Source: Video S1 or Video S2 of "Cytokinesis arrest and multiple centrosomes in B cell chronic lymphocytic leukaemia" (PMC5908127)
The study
The authors isolate CD19+ B cells from the blood of CLL patients and of healthy donors, and compare their cell division, centrosomes and the expression of cell cycle genes, using immunostaining, live imaging, immunoblots and RNA measurements.

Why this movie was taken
It is one of two live recordings, one of CLL cells (Video S1) and one of healthy donor cells (Video S2). The file order does not settle which this is, so the donor type is unsure. Freshly isolated CD19+ cells were kept on CD40L feeder cells throughout imaging. Single greyscale panel that looks like transmitted light (probably DIC); no fluorescent marker is visible. Recordings in the study lasted about 1 h each; the frame interval and exact duration of this file are not stated. No clock or scale bar is visible in the frames supplied.

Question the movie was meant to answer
How do two neighbouring B cells move relative to each other over time, and what happens to the distance and any contact between them?

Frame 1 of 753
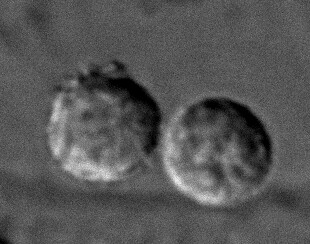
Two CD19+ B cells, from either a CLL patient or a healthy donor, sit side by side on what is probably an out-of-focus CD40L feeder layer, the faint bands behind them. A B cell of this kind is mostly nucleus inside a thin shell of cytoplasm, with a contractile actin cortex that holds it round unless local actin assembly pushes the membrane out. In other work, CD40L stands in for T-cell help: through CD40 it activates NF-κB, supports survival and cell cycle entry, and raises adhesion molecules such as ICAM-1 that let B cells cling together. The recording tests whether these neighbours approach, hold contact or part.

At the start, the two cells differ in surface activity. One is asymmetric, with small, irregular protrusions clustered on the side facing obliquely away from its partner and a flatter flank beside them. These are probably actin ruffles, or a trailing uropod, though blebbing from stress is possible; only movement can tell. The other is round and smooth, with no obvious front. Their facing membranes are separated by at most a narrow gap, so a firm adhesion cannot be claimed. Neither cell shows a cleavage furrow, and no clear bridge joins them, so whether they are recent daughters or chance neighbours stays open.

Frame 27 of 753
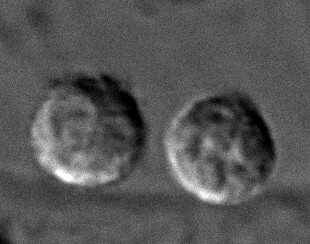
The two B cells are moving apart, mostly because the ruffled one is leaving. Their facing edges touch or nearly touch until about frame 9; then the ruffled cell shifts steadily away by roughly a seventh of its diameter. The smoother cell holds its place until about frame 17 and then slips outward by about 4%, so the gap reaches roughly a sixth of a diameter. The background stays put, so this is not stage drift. No strand spans the widening gap and neither facing membrane is drawn out, so any adhesion between them was weak or absent.

The ruffled cell's protrusions persist on a side oblique to its path, so they are neither a clear leading edge nor a clear uropod. Meanwhile its flat flank rounds up and a curved internal contour, possibly the nuclear edge, appears toward the advancing side. Cortical contraction with slow crawling or rolling would fit, though a focus change could expose that contour.

The smoother cell becomes slightly angular on its far side as it begins to slip, probably from local cortical remodelling.

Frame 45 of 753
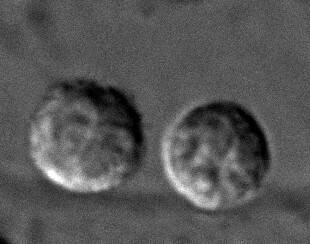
The separation stops and partly reverses. The gap first widens to about a fifth of a diameter by frames 31 to 35, then closes to slightly less than at the start of this interval by frame 45. During the same period both B cells shift together, across the line joining them, by about one fifteenth of a diameter while the feeder-layer background stays put. Two unconnected cells moving in step point to a common push, probably gentle fluid flow or movement of the surface beneath them. This weakens the earlier case for active departure by the ruffled cell. The late closing is not shared, however: the smoother cell slips toward its partner by another fifteenth of a diameter and the ruffled cell edges inward less, so independent movement also contributes.

The smoother cell loses the angular corner on its far side and becomes rounder, as cortical tension would do once a local deformation relaxes. Its interior rearranges too, with a compact spot appearing near the lower margin and persisting. This could be an organelle or chromatin clump, brought into view by slight rolling or a focus change.

The ruffled cell keeps its protrusions on the same side, though they are shorter, probably through partial retraction.

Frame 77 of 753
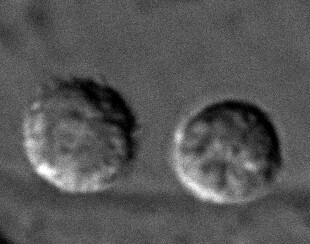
The two B cells resume separating, and now both contribute. Until about frame 66 each mostly jitters and the gap changes little; then they move in opposite directions and the gap nearly doubles, to about a third of a cell diameter, while the feeder-layer background stays put. A single uniform push cannot explain opposite motions, so the shared drift inferred earlier does not account for this step. Independent crawling or rolling is likelier, though uneven flow or feeder movement remains possible. No connecting strand appears, so no lasting adhesion is evident.

As the smoother cell moves, its lower bulge flattens into a rounder contour. Its compact spot near the lower margin fades while another appears toward the far flank. This sudden rearrangement alongside displacement suggests rolling or cytoplasmic remodelling, although a focus change could contribute.

The ruffled cell's protrusions look finer and more distinct, probably actin-based microvilli or ruffles, but remain oblique to its path, so still no clear leading edge.

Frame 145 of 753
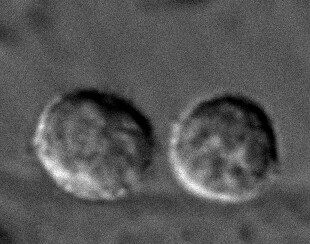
The separation reverses: the ruffled B cell moves back toward its neighbour, and the gap falls to roughly half its earlier width. Most closing occurs by about frame 111; the gap then fluctuates before narrowing again. The smoother cell adds only a small inward shift, and the feeder background stays put, so stage drift is not the cause. No contact or bridge is visible, so the earlier departures look like back-and-forth wandering rather than lasting separation.

The ruffled cell also changes shape. It lengthens obliquely toward the lower partner-facing side, and its upper protrusions shorten into a smoother contour. Inside, a rounded area, probably the nucleus, becomes offset away from the neighbour, leaving a broader streaked zone, probably cytoplasm, facing it. This suggests polarisation with cortical actin remodelling, although rolling or a focus change could contribute.

The smoother cell's internal pattern largely persists, arguing against much rolling; its far flank flattens modestly.

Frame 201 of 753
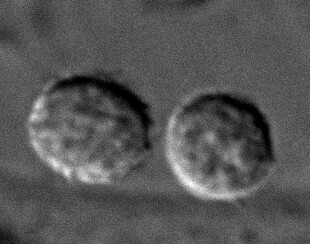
The ruffled B cell now slides past its neighbour, and the two briefly become linked by a thin projection. It holds nearly still until about frame 173, then speeds up and shifts roughly a seventh of its diameter, mainly across the line joining the cells. The smoother cell slips toward it by about 5% of a diameter, so the gap stays similar. From about frame 179 to 199 a fine pale strand spans the gap between the facing membranes, and by 201 it can no longer be followed across. It is probably a filopodium or long microvillus. In other work, cultured CLL cells touch through filopodia that form and retract within seconds (PMC3995717). Whether this strand adheres or pulls is not shown.

Fine protrusions also reappear on the ruffled cell's upper side around frame 182, and this time the cell moves broadly toward them. Actin-driven crawling is therefore more plausible than before, although the protrusions could simply accompany rolling. Its offset rounded area gives way to oblique streaks, and a small lobe forms on the far flank, probably through cytoplasmic and cortical remodelling; rolling or a focus change could also expose this pattern.

The smoother cell briefly flattens along its upper far side, then rounds up with its interior largely unchanged, so it shifts without rolling much.

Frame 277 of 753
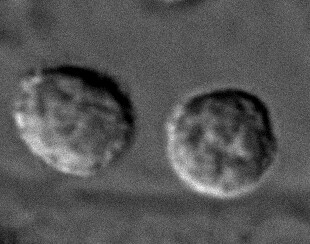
The ruffled B cell makes a brief approach, then leaves again, now with better evidence that it is crawling. By frames 211–217 the gap has almost closed and its fine surface projections reach, or very nearly reach, the neighbour, so brief contact is likely though not resolved. The gap reopens by frame 226. Around frames 239–247 a pointed corner on the smoother cell's upper facing margin reaches toward the ruffled cell, then withdraws. The gap widens steadily after frame 252 to nearly a third of a cell diameter, about twice its width at the start of this interval. No lasting tether appears, so any adhesion was too brief or weak to hold them.

From about frame 239 the far flank of the ruffled cell becomes lobed, then extends into an angular, ruffled corner toward its upper side, and the cell moves that way while its partner-facing side smooths. Actin assembly at a new front would explain this. The oblique streak inside largely persists, which argues against much rolling.

The smoother cell hardly travels but turns: between frames 225 and 251 its internal pattern rotates as a unit by about 14°. Its grip on the surface must allow pivoting, whether driven by its own cortex, by flow or by its neighbour. Its upper outline becomes slightly squarer.

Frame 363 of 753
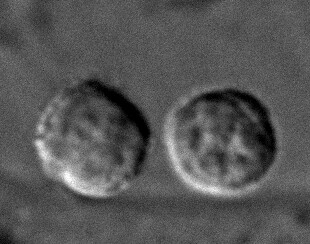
The ruffled B cell hovers away from its neighbour, then returns in one abrupt step. Until about frame 349 the gap fluctuates, peaking near half a cell diameter; within the next 14 frames the cell shifts by roughly that distance, obliquely back, leaving only about a seventh of a diameter. The departure was therefore not lasting, and contact has not yet been regained.

If the recording spans about an hour, this step would suit amoeboid crawling at a few micrometres per minute, within the range measured for B cells on matrix (PMC5895587); release of a weak hold on the feeder surface could also contribute. Before it, the cell's oval outline turns upright, then tilts again with its internal streak, suggesting pivoting, so the earlier case against rolling is weaker. A notch and small lobe now mark the lower far flank, probably through local cortical contraction.

The smoother cell stays in place but turns again: its internal pattern rotates by about another 14° by frame 301, in the same direction as before, then swings back about 6° by frame 363. A curved line, possibly the nuclear edge, becomes clearer near its upper far margin. Its steady position argues against uniform flow, unless it is better anchored, though an anchor that permits pivoting cannot be broad.

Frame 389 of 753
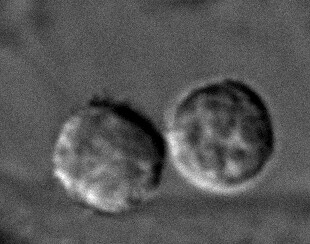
The ruffled B cell completes its return and now meets, or very nearly meets, its neighbour. It closes about half the gap in a quick early slide to about frame 369, then slows to a creep that closes the rest by frame 389, while also sliding obliquely past its partner. Overlapping membrane edges could mimic touching, but this is the strongest evidence for contact so far; whether adhesion receptors such as LFA-1 and ICAM-1 engage is unknown.

The smoother cell changes too: its upper margin rises while its lower margin hardly moves, and its partner-facing flank flattens, with a small kink where the cells meet. Mild compression or its own cortical remodelling would fit. Its internal pattern persists, so it deforms more than it rolls.

The ruffled cell's far-flank notch smooths out. Its fine upper protrusions become more prominent but lie on the trailing side, so the earlier idea that they mark a leading front does not hold for this movement. A thin, irregular fringe at the lower partner-facing edge is the likelier front.

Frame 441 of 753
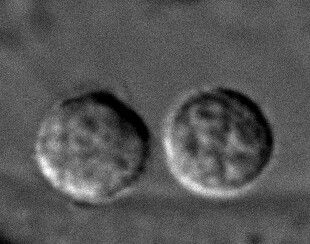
The two B cells separate again, so their meeting did not become a stable adhesion. They stay touching or nearly touching until about frame 411; the gap then opens in small steps, around frames 413 and 425, and widens to about a seventh of a cell diameter by frame 441. The ruffled cell does most of the moving, obliquely back toward its upper far side. As the gap opens, the smoother cell shifts slightly the same way, then partly returns, and its internal pattern turns by about 6°. A brief pull through a weak contact would explain the shift, but a shared push remains possible, and no strand is resolved between them.

The smoother cell loses its contact-side kink and its raised upper margin settles into a rounder outline, as cortical tension would restore after mild compression.

In the ruffled cell, the coarse upper protrusions and the lower partner-facing fringe give way to smoother edges, while an angular upper shoulder forms broadly toward its path. This suggests the actin-rich front has been rebuilt there. Its streaked interior becomes mottled, probably through turning or internal rearrangement, though a focus change could contribute.

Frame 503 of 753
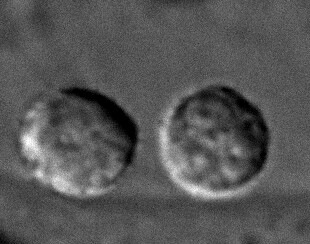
The ruffled B cell makes another close approach, then crawls away with a clearer front on its outer side. It edges inward around frame 458, and with a smaller slip by the smoother cell the gap closes almost completely. From about frame 459 to 471 the facing edges touch or nearly touch, without the flattening seen in the previous meeting, so contact is possible but unproven. The gap reopens from about frame 472 and reaches about a fifth of a cell diameter by frame 503, mostly through the ruffled cell's retreat.

Small points appear on the ruffled cell's far flank around frame 472. They broaden into an uneven, lobed fringe as the cell moves that way and lengthens slightly, while its upper edge smooths. Actin-driven membrane extension at this new front, with cortical contraction elsewhere, is the likely cause. A dark internal streak nearly keeps its orientation from about frame 482, arguing against much rolling during the retreat.

The smoother cell slips inward, partly returns, and flattens along its upper far margin. Its internal mottling gradually rearranges with little turning in the plane of view, so organelle movement or a slight roll toward or away from the viewer is likely, though focus could contribute.

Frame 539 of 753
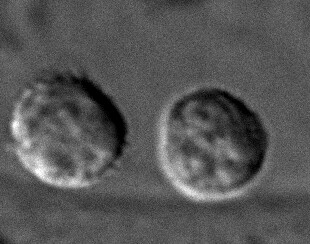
The ruffled B cell continues its retreat in two separate moves. It first slips obliquely past its neighbour until about frame 515, leaving the gap little changed, then nearly stalls. After frame 527 it moves outward, widening the gap to about a third of a cell diameter. The smoother cell and feeder background hardly shift, so crawling with intermittent grip on the surface fits better than uniform flow. No tether is visible.

The broad, lobed outer fringe narrows as this cell becomes rounder, so the front described earlier was short-lived. Fine spikes, probably actin-based microvilli or filopodia, return on its upper side and later also appear at the lower partner-facing edge, which is trailing. They therefore do not mark a single leading front. An oblique internal streak emerges by frame 515 and then holds its orientation, arguing against much rolling during the outward step.

The smoother cell develops a slightly angular far flank and a straighter partner-facing side, probably through cortical remodelling, while most of its internal pattern persists.

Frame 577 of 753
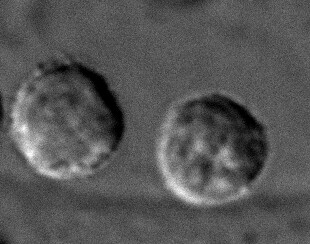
The ruffled B cell stops retreating and slips across its neighbour, so the outward move does not continue. It stays nearly still until about frame 552, then shifts toward its upper side by about a tenth of its diameter. The smoother cell creeps a little the opposite way and the feeder background stays put, so uniform flow does not explain the motion. The gap widens only slightly, to about a third of a diameter, with no strand across it.

From frame 552 the dark edge of another body, probably a third cell, appears close to the ruffled cell's outer flank. Crowding could limit further retreat, though contact is not clear.

Fine strands rise from the ruffled cell's upper side around frames 558–564, as it moves that way. They are probably filopodia or long microvilli, which could probe or grip the surface. Its dark interior patches fade to a more even centre, with beaded texture along the lower partner-facing margin, suggesting turning or internal rearrangement, though focus could contribute.

The smoother cell gains an angular far shoulder, and its internal mottling gradually rearranges.

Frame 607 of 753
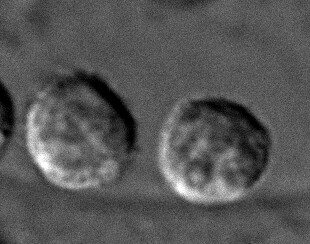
The ruffled B cell turns back toward its neighbour in one quick step, then slides obliquely past it. Around frames 582–587 it jumps inward and the gap falls from about a third to a fifth of a cell diameter. It then drifts toward its lower side by about a seventh of a diameter, while the gap widens slightly and narrows again without contact. The feeder background stays put.

The outer body now looks more like a third cell. It advances mostly after the ruffled cell has stepped away and a space remains between them, so direct pushing is unlikely; crawling or local flow could carry both.

The ruffled cell's upper strands shorten to a blurred fringe that trails its slide. A beaded lower margin gives way to a small rounded lobe, possibly a new protrusion or bleb. An oblique streak, perhaps a nuclear fold, sharpens by frame 597 and holds its orientation, arguing against much rolling afterwards.

The smoother cell barely travels, but its far shoulder sharpens, probably through cortical remodelling.

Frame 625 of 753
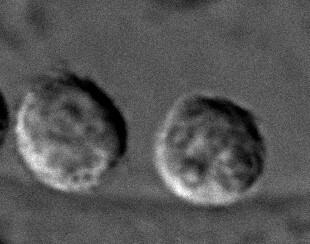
The ruffled B cell edges away again, and part of this motion is shared. It stays almost still until about frame 611, then slides outward until about frame 623 by roughly 6% of its diameter. The smoother cell drifts the same way by about half as much, leaving the gap near a quarter of a diameter, with no tether. The outer third cell also shifts that way while the feeder background stays put, so gentle flow past loosely held cells probably adds to any crawling.

The rounded lobe on the ruffled cell's lower partner-facing side flattens from frame 613 into a beaded, slightly notched margin with small dark spots, possibly vesicles. Retraction of a bleb or short protrusion would fit. The oblique streak fades as a dark patch appears in the upper interior, so the stable orientation noted earlier has ended, probably through turning or internal rearrangement, though focus could contribute. Upper spikes persist.

The smoother cell's sharp far shoulder rounds off by frame 625, as cortical tension would do, while its internal pattern persists.

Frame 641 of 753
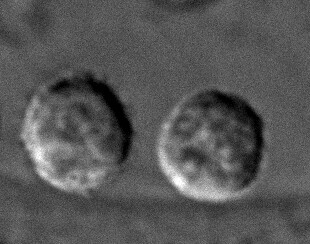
The ruffled B cell stops retreating, and the third cell beyond it withdraws out of view by about frame 635. The ruffled cell hardly moves as this happens, so the two are probably not attached and are not being carried by one uniform flow. The gap to the smoother cell only fluctuates around a quarter of a diameter, without contact or a tether. Near the end the ruffled cell creeps inward by a few percent of a diameter.

The larger change is in the smoother cell. It rises by about 5% of a diameter, and its internal mottling turns as a unit by about 10°, so it pivots where it sits. Meanwhile its far flank pulls in and flattens between blunt corners by frames 633–636, and the corners then soften as the cell becomes narrower. Cortical actomyosin contraction would fit the shape change, and slight rolling on a weak grip would fit the turn. An arc near the far flank fades.

The ruffled cell's upper fringe shortens while a small point forms on its outer flank, probably through modest actin turnover.

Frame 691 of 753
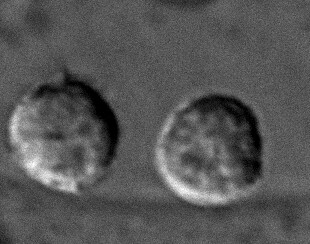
The ruffled B cell makes one more brief approach, then retreats. By frame 649 it jumps obliquely up and inward, narrowing the gap to about a sixth of a cell diameter; it then backs off and down, and by frame 674 the gap exceeds a third, with no tether. Afterward both cells drift slightly the same way and the gap holds.

The third cell returns by frame 649, so its earlier withdrawal was temporary. It then retreats alongside the ruffled cell and is gone by frame 674. A narrow space separates them, so local flow or movement of the underlying surface may add to crawling.

During the retreat, the ruffled cell's ragged partner-facing margin smooths and its upper fringe resolves into one short spike, probably an actin-based protrusion or retraction fibre. A dark slit, possibly a nuclear fold, appears by frame 674 and persists, suggesting turning or internal rearrangement, though focus could contribute.

The smoother cell barely travels; its flattened far flank ends in a lower corner, probably through cortical remodelling.

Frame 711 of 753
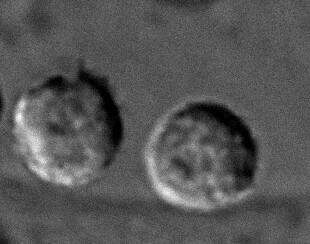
The smoother B cell, usually the stay-at-home partner, now makes the first approach. Between about frames 693 and 703 it slips toward its neighbour, then creeps lower, covering about a tenth of a diameter in all. Over nearly the same frames the ruffled cell rises by about 6% of its diameter without closing in; it steps inward only after frame 708. The gap falls from about a third to somewhat under a quarter of a diameter, without contact or a tether. The cells slide in opposite directions across their shared axis, so uniform flow cannot explain the whole approach. The third cell's edge reappears with the final step, so local flow may add to it.

As the smoother cell moves, its interior gains a sharper curved dark patch and a second spot beside it, which then persist; slight turning or organelle movement would fit, though focus could contribute. Its far flank rounds above a persistent lower corner.

The ruffled cell's spike shifts along its upper margin toward the neighbour, a notch deepens beside it and its lower corner smooths, probably through cortical remodelling with some turning.

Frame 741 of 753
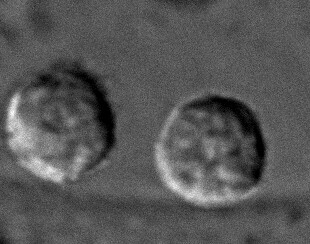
The two B cells part again, ending the latest approach without contact. The gap grows slowly to about frame 721, then mainly between 726 and 731, reaching over a third of a cell diameter. Both contribute: the smoother cell slips outward and slightly up, while the ruffled cell drifts the other way, as does the third cell, gone from view by about 737. Their opposite paths rule out one uniform flow; independent crawling or rolling is likelier, with local flow possible on the ruffled cell's side.

The smoother cell's interior reorganises during the fast step. Its curved dark patch sinks toward the lower partner-facing margin and a brighter central area appears, so the persistence noted earlier has ended. Partial rolling would fit, though focus could contribute.

The ruffled cell's single spike and upper notch give way to a finer fringe, and its lower partner-facing side flattens beside a new cleft, probably through cortical actin remodelling. A central dark patch persists, arguing against much rolling. A faint thread at the lower partner-facing corner does not cross the gap, so it is probably a short protrusion or retraction fibre.

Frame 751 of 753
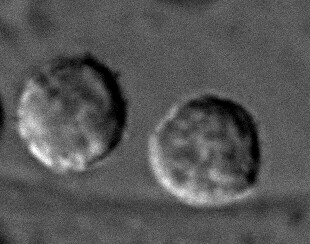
The two B cells approach once more, so the latest parting was again temporary. After holding nearly still until about frame 744, the ruffled cell jumps inward and upward by frame 748, then creeps on. The smoother cell slips inward mainly after 748, cutting the gap from over a third to about a fifth of a cell diameter, without contact or a tether. The third cell's edge reappears with the jump, so local flow or surface movement may add to crawling on that side.

During the jump the ruffled cell loses its central dark patch, and a pale band appears beneath its upper partner-facing margin. Its cleft and thread give way to a beaded lower margin, suggesting turning with cortical remodelling. The smoother cell keeps its mottling but flattens along its far flank above a sharper lower corner, so it deforms more than it rolls.

Near the end, the pair still shows intermittent wandering with at most brief contact and no stable adhesion.

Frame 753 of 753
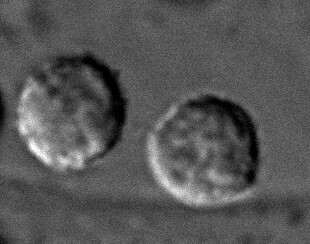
The two B cells hold their spacing as the recording ends, with the gap still between a fifth and a quarter of a cell diameter and no contact or tether. The smoother cell shifts inward by only a percent or two of its diameter, keeping its mottling and its sharp lower far corner. The ruffled cell stays almost still, with the same pale band and beaded lower margin. So the turning suggested during its last jump has stopped, and the cortex keeps the shape that jump left. The third cell's edge remains beside it.

Over the whole movie, the pair alternates between approach and retreat, mostly driven by the ruffled cell. Their edges touch or nearly touch in short episodes, at frames 1–9, 211–217, 389–411 and 459–471, and one thin projection bridges the gap around 179–199. Weak, intermittent grip on the feeder surface, with some local flow, probably explains this better than lasting adhesion. Neither cell shows a cleavage furrow at any point described, and this behaviour alone cannot reveal whether the donor had CLL.

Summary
B cells stay round through cortical tension, while local actin assembly builds protrusions. Intermittent grip on the feeder surface probably turns this activity into stop-and-go movement. The two cells behave differently: one repeatedly changes its fringe, lobes and outline and does most of the travelling, while the smoother one travels little but deforms and pivots, at times by 10–15° within a few tens of frames.

The pair starts touching or nearly touching, separates by frame 77, and partly closes by 145. A thin projection bridges the gap around 179–199. The ruffled cell reaches or nearly reaches its neighbour at 211–217 and retreats until about 353, when the gap peaks near half a cell diameter. It then returns abruptly, and the cells meet or nearly meet at 389–411. They part by 413, nearly touch again at 459–471, and part once more. Later approaches, around 587, 649, 711 and 751, stop at a sixth to a quarter of a diameter. Some late steps coincide with shifts of a third cell, so local flow or surface movement probably adds to crawling. No furrow, division or lasting tether is visible. Only frame numbers can be given, because the interval is unknown.

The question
The movie answers this partly. Distance changes are clear: the gap is near zero at frame 1, wider at 201, 503 and 641, and between a fifth and a quarter of a diameter at 753. Centre-to-centre distance grows modestly, from roughly 1.1 to 1.3 diameters, with repeated reversals between. Both cells end displaced the same way; the ruffled cell goes further, and the smoother one partly follows.

Contact is less certain. The best candidate is 389–411, when the smoother cell's facing flank flattens; 1–9, 211–217 and 459–471 are weaker candidates, because overlapping edges could mimic touching. No lasting adhesion forms. Transient contacts through short-lived filopodia are also described for cultured CLL cells (PMC3995717), but this pair alone cannot settle the donor or show whether CLL alters the behaviour. In the study's companion recording, one cell of another pair forms a tail-like rear late on; neither cell here does.

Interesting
First, the neighbours differ persistently in surface activity despite sharing an environment. This could reflect different activation, cell cycle stage, stress or surface grip. The difference is clear; its cause is not. Live actin and cell cycle reporters with a viability dye, across many cells, would test it.

Second, contact seems to come in two forms: a thin strand that spans the gap for about 20 frames, and a broad meeting in which the smoother cell flattens and kinks, then rounds up by 441. The strand is seen; whether it adheres or pulls is not. The flattening may be compression or independent remodelling; confidence is moderate. Membrane labelling in three dimensions would establish contact, and myosin inhibition would test the recovery.

Third, the ruffled cell moves in abrupt steps between stalls, notably at 353–363 and 582–587, its protrusions do not reliably predict direction, and the smoother cell pivots in place. This suggests weak, intermittent grip, with flow contributing later; confidence in the mechanism is low. Tracer beads would measure flow, while integrin or actin inhibitors, and substrates lacking feeders, would separate adhesion from crawling.

